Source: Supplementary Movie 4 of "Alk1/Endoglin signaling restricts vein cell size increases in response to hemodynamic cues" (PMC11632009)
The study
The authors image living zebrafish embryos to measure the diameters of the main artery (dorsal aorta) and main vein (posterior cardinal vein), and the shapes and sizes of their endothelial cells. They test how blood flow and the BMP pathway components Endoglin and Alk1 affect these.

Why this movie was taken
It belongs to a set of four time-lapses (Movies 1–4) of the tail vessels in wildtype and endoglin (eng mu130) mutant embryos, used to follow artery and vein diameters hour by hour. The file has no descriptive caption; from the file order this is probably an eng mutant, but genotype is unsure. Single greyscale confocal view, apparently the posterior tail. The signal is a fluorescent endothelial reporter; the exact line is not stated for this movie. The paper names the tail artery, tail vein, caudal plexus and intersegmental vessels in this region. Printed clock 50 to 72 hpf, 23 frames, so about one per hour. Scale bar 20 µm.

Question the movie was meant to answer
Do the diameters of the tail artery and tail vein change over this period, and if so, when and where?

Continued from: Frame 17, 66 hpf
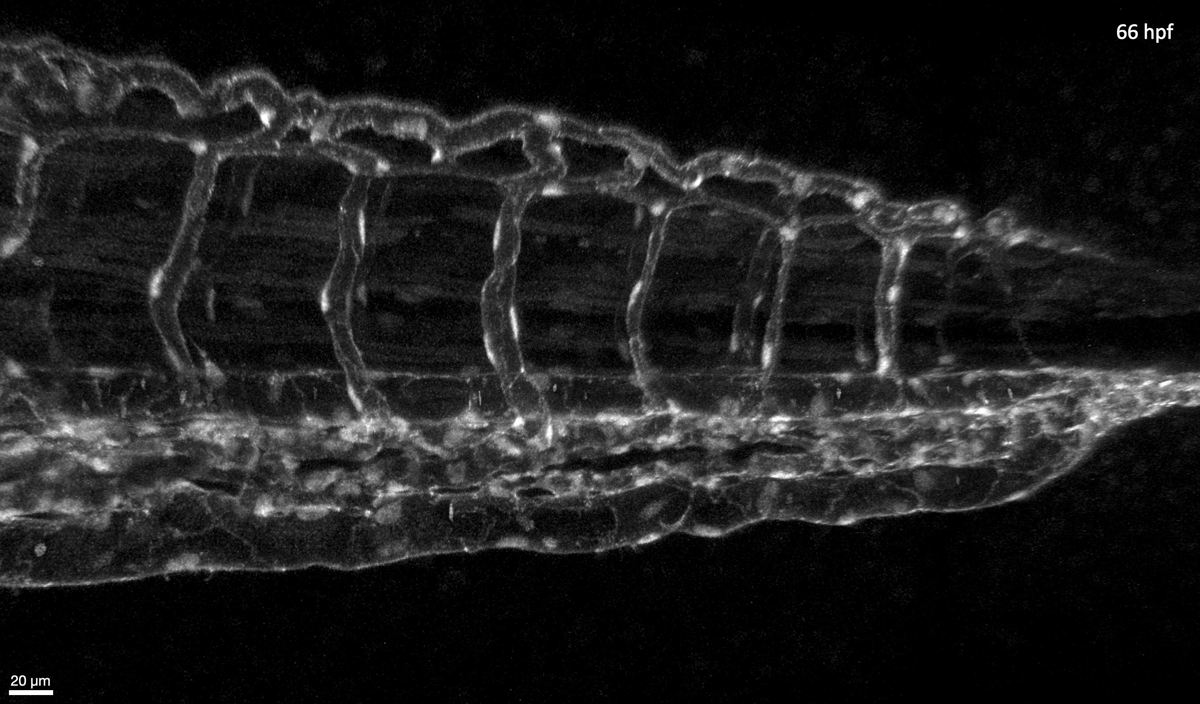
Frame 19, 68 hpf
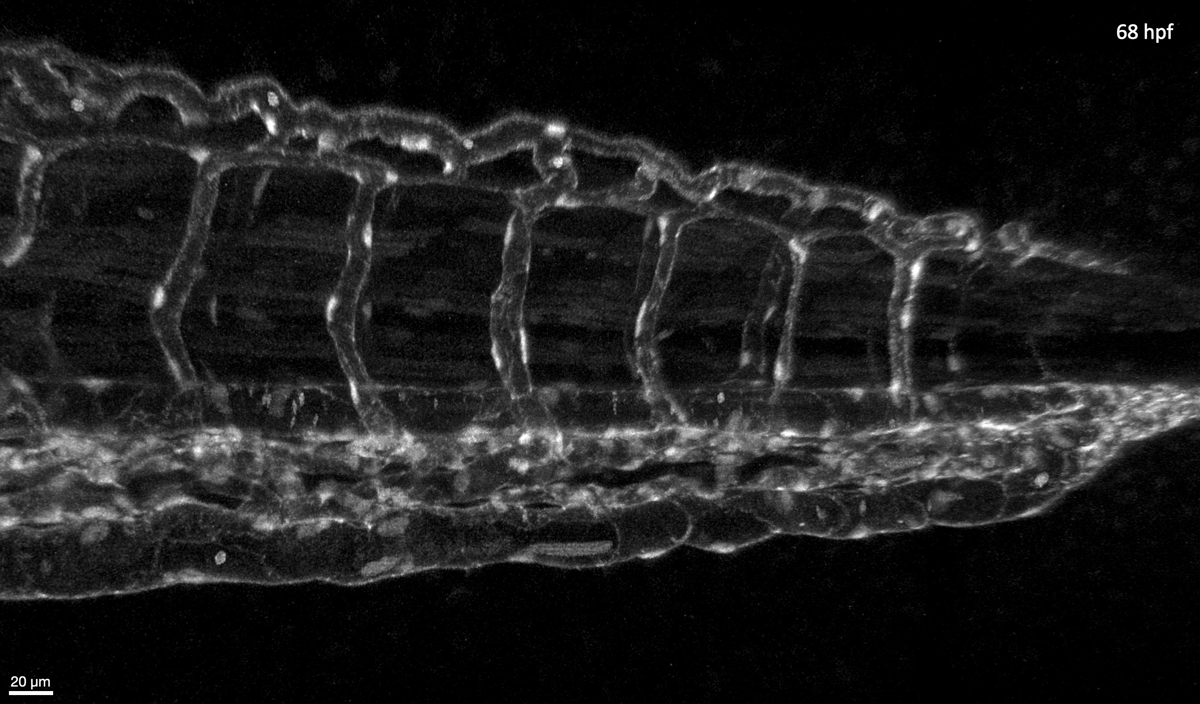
The artery reaches its widest here, about 19–20 µm, roughly a fifth above its mid-50s width, while blood cells probably keep passing through the loop. The ventral venous channel holds near 25–26 µm. Narrow flecks recur in the artery at 67 and 68 hpf. At 68 hpf the vein contains compact round cells and a striped streak nearly 40 µm long, likely a cell moving during scanning. Similar round cells appear in the dorsal vessel, suggesting its connected lumens admit blood cells. These snapshots do not show flow speed or direction.

In the posterior vein, endothelial borders form arcs across the channel, and the ventral wall dips where some meet it. The brightest arc has kept its place since about 60 hpf, as a junction between wall cells would, though a fold or local constriction could also stay put.

The bright body at the base of the posterior well-formed intersegmental vessel now straddles the artery's roof, so this endothelial cell is probably entering the arterial wall, and the vessel above it has widened to over 9 µm. Behind it, the thin posterior strands persist, and the leading dorsal sprout gains only a few micrometres beyond tail drift.

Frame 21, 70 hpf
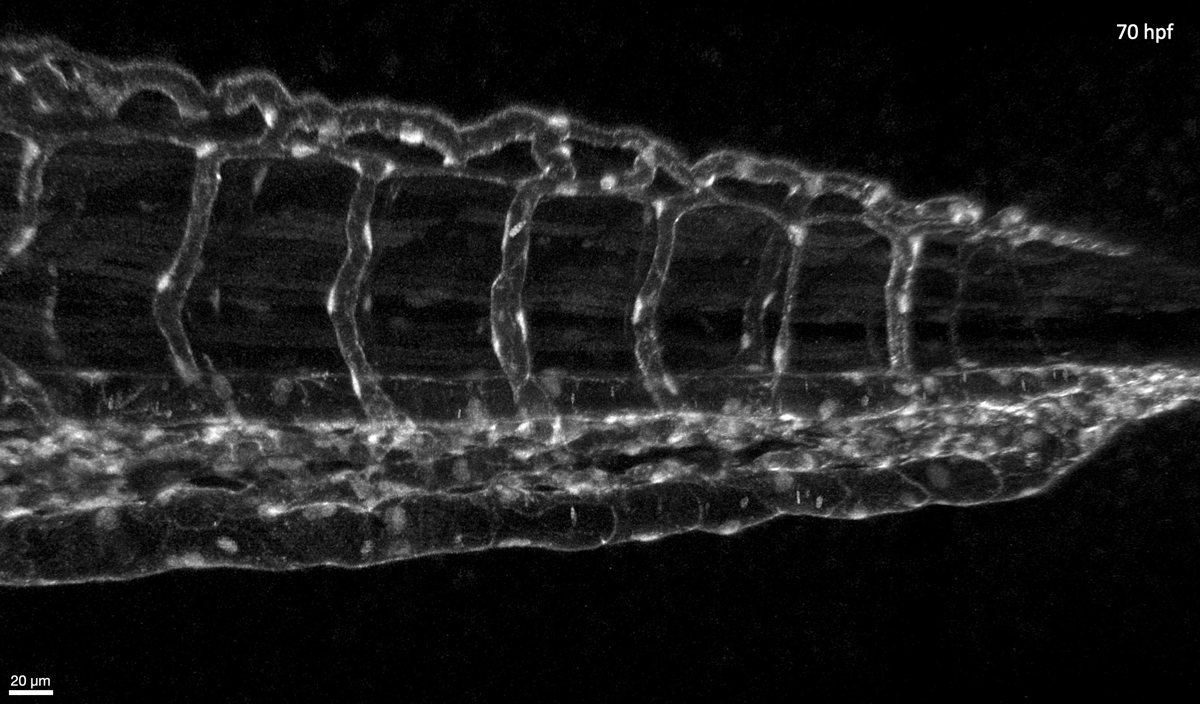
An endothelial cell probably completes its move from the posterior well-formed intersegmental vessel into the tail artery. The bright body that straddled the artery's roof at 68 hpf slants through it at 69 and lies wholly within the artery's outline at 70, presumably in its side wall. A similar change occurs one vessel further back, where the basal body flattens onto the artery's roof at 70 hpf and leaves a thin strand above. Artery width has stopped rising, at about 18–19 µm, and the ventral channel keeps its depth within error.

In the posterior vein, fine borders still outline broad patches of wall, and a pale oval body stays just behind one of them at 68, 69 and 70 hpf, as expected for a junction-bounded cell and its nucleus. Some of the ventral wall's dips soften, which weakens the fold or constriction reading. Whether such cells are abnormally large cannot be judged without wildtype.

The 40 µm streak and the round dorsal cells of 68 hpf are gone, but flecks persist in both main vessels and a new round body lies in the dorsal network at 70. A bright body in a mid-tail intersegmental vessel at 69 hpf and a striped one higher up at 70 suggest passing blood cells.

The leading sprout stalls while its base looks more continuous with the dorsal vessel.

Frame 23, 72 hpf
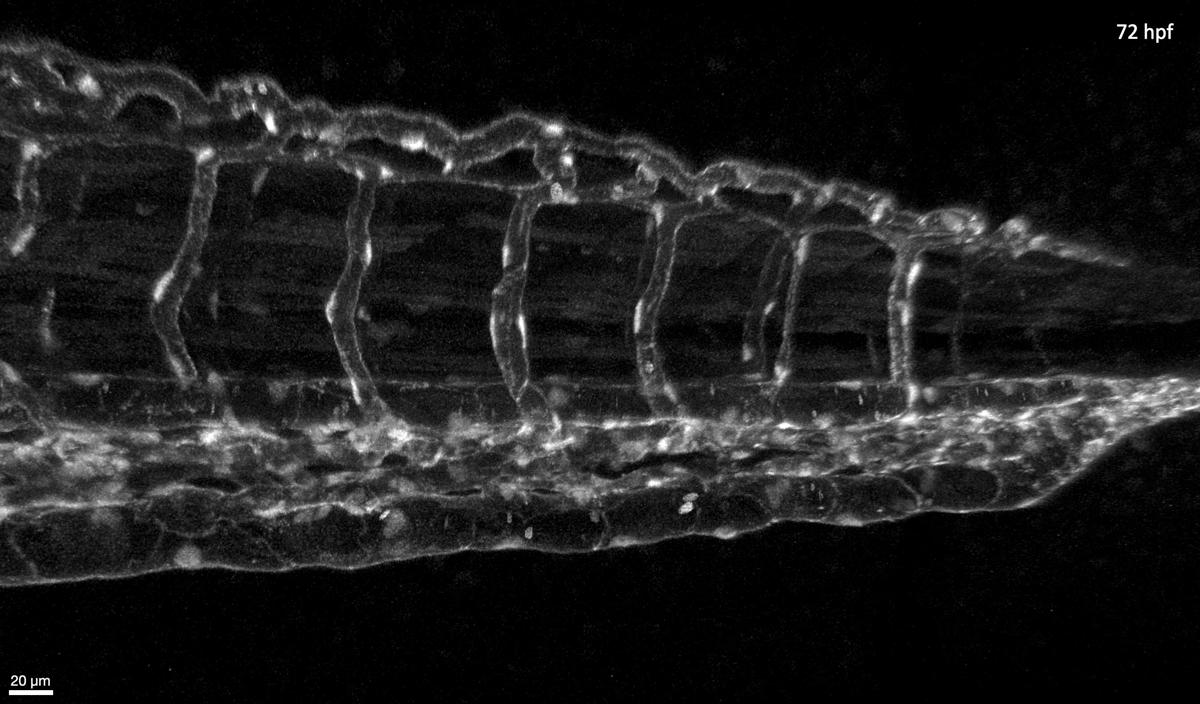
The endothelial cell that came down the posterior well-formed intersegmental vessel stays within the artery's outline at 71 and 72 hpf, a rounded body just below the roof that joins the vessel's base to the artery wall. Fine lines crossing the artery beneath this vessel have been visible for many hours, so they are probably borders of cells in the artery's side wall, and there is no sign of a new link to the venous plexus. In other work, venous sprouts do connect to some intersegmental vessels and turn them into veins, as venous cells migrate in and displace arterial ones [PMC6294260]; the movement here is the opposite, out of the vessel toward the artery.

The main vessels end the day wider than they began. The artery is about 18–19 µm across, slightly below its 67–69 hpf peak but still some 2 µm above its mid-50s width, and the ventral vein keeps its gained depth. Flecks in the artery and a striped pair in the vein suggest blood cells still pass through.

The posterior venous wall patch keeps its borders, but its oval body dims and lies about 5 µm further anterior, overlapping the border, so the 70 hpf assignment to that cell is less certain. The leading sprout gains no ground.

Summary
The tail artery carries blood toward the tip. Blood returns through the venous plexus and caudal vein, and intersegmental vessels link this axis to the dorsal vessel. Endothelial cells set each vessel's bore; elsewhere they adjust it through flow sensing and Alk1/Endoglin signalling.

From 50 to 54 hpf, dorsal sprouts met neighbours and closed loops, probably by anastomosis, while a short arterial stub retracted. From about 56 to 65 hpf, tissue islands above the ventral venous channel flattened and the channel deepened into the main venous route. From about 60 hpf the artery widened, reaching a plateau at 66–69 hpf. Fine endothelial borders spanned the vein's wall, probably junctions of broad, flat cells. Small bodies free in the artery from 53 hpf and striped cells in the vein from 62 hpf suggest passing blood cells, though flow was never measured. Between 54 and 62 hpf a cell climbed out of the most posterior intersegmental vessel into the dorsal vessel, leaving a thread, and between 63 and 70 hpf another moved down a more anterior one into the artery's outline.

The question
Yes, both change. The artery is steady at about 16 µm until 59 hpf, then widens along its length to about 17 µm at 62, 18.5 at 65 and 19–20 at 67–69 hpf, and is 18–19 µm at 70–72. The gain, 2–3 µm or 15–20%, appears in hourly averages along the vessel but is easily missed between neighbouring frames. The ventral venous channel deepens from about 21 µm at 54 hpf to 25 µm at 65, then holds. The whole venous bed meanwhile becomes shallower, in mid-tail from about 65 to 60 µm, so channels probably merged as the bed shrank.

Wildtype dorsal aorta narrows over this period, and Endoglin-deficient aorta widens as its cells grow excessively [PMC11392406]. In the companion movies, the artery narrows in 1 (about 18–20 to 14 µm) and 3 (about 15 to 10–11 µm) and widens in 2. This embryo's widening therefore fits an eng mutant, but genotype is unconfirmed, depth in one view is not true diameter, and cell size was not measured.

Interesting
1. Dorsal endothelium builds an outer vessel above the first longitudinal one. Sprouts join by 54 hpf, the outer vessel shows two separated walls by 62, and several enclosed gaps shrink by 72. This could be a useful route or excess branching. The architecture is clear, its meaning uncertain. Compare confirmed wildtype siblings and trace tracer flow through it.

2. The most posterior intersegmental vessel thins as its cells leave: one joins the dorsal vessel by 53 hpf, and another climbs about 48 µm from base to dorsal vessel between 54 and 62. The next vessel forward also stays a thread. This looks like pruning by migration, known elsewhere [PMC4401640]. Confidence is moderate, because depth could hide the remaining endothelium. Track nuclei in three dimensions, image blood flow, and stop flow temporarily.

3. The posterior well-formed intersegmental vessel widens from about 6.5 to 9–10 µm between 64 and 69 hpf while a cell body slides down it into the artery's outline. It may be adding a cell to the arterial wall as the artery widens, though the artery's widening began earlier. Confidence in the movement is good, in its destination moderate. Label single cells, count arterial endothelial cells, and compare wildtype.

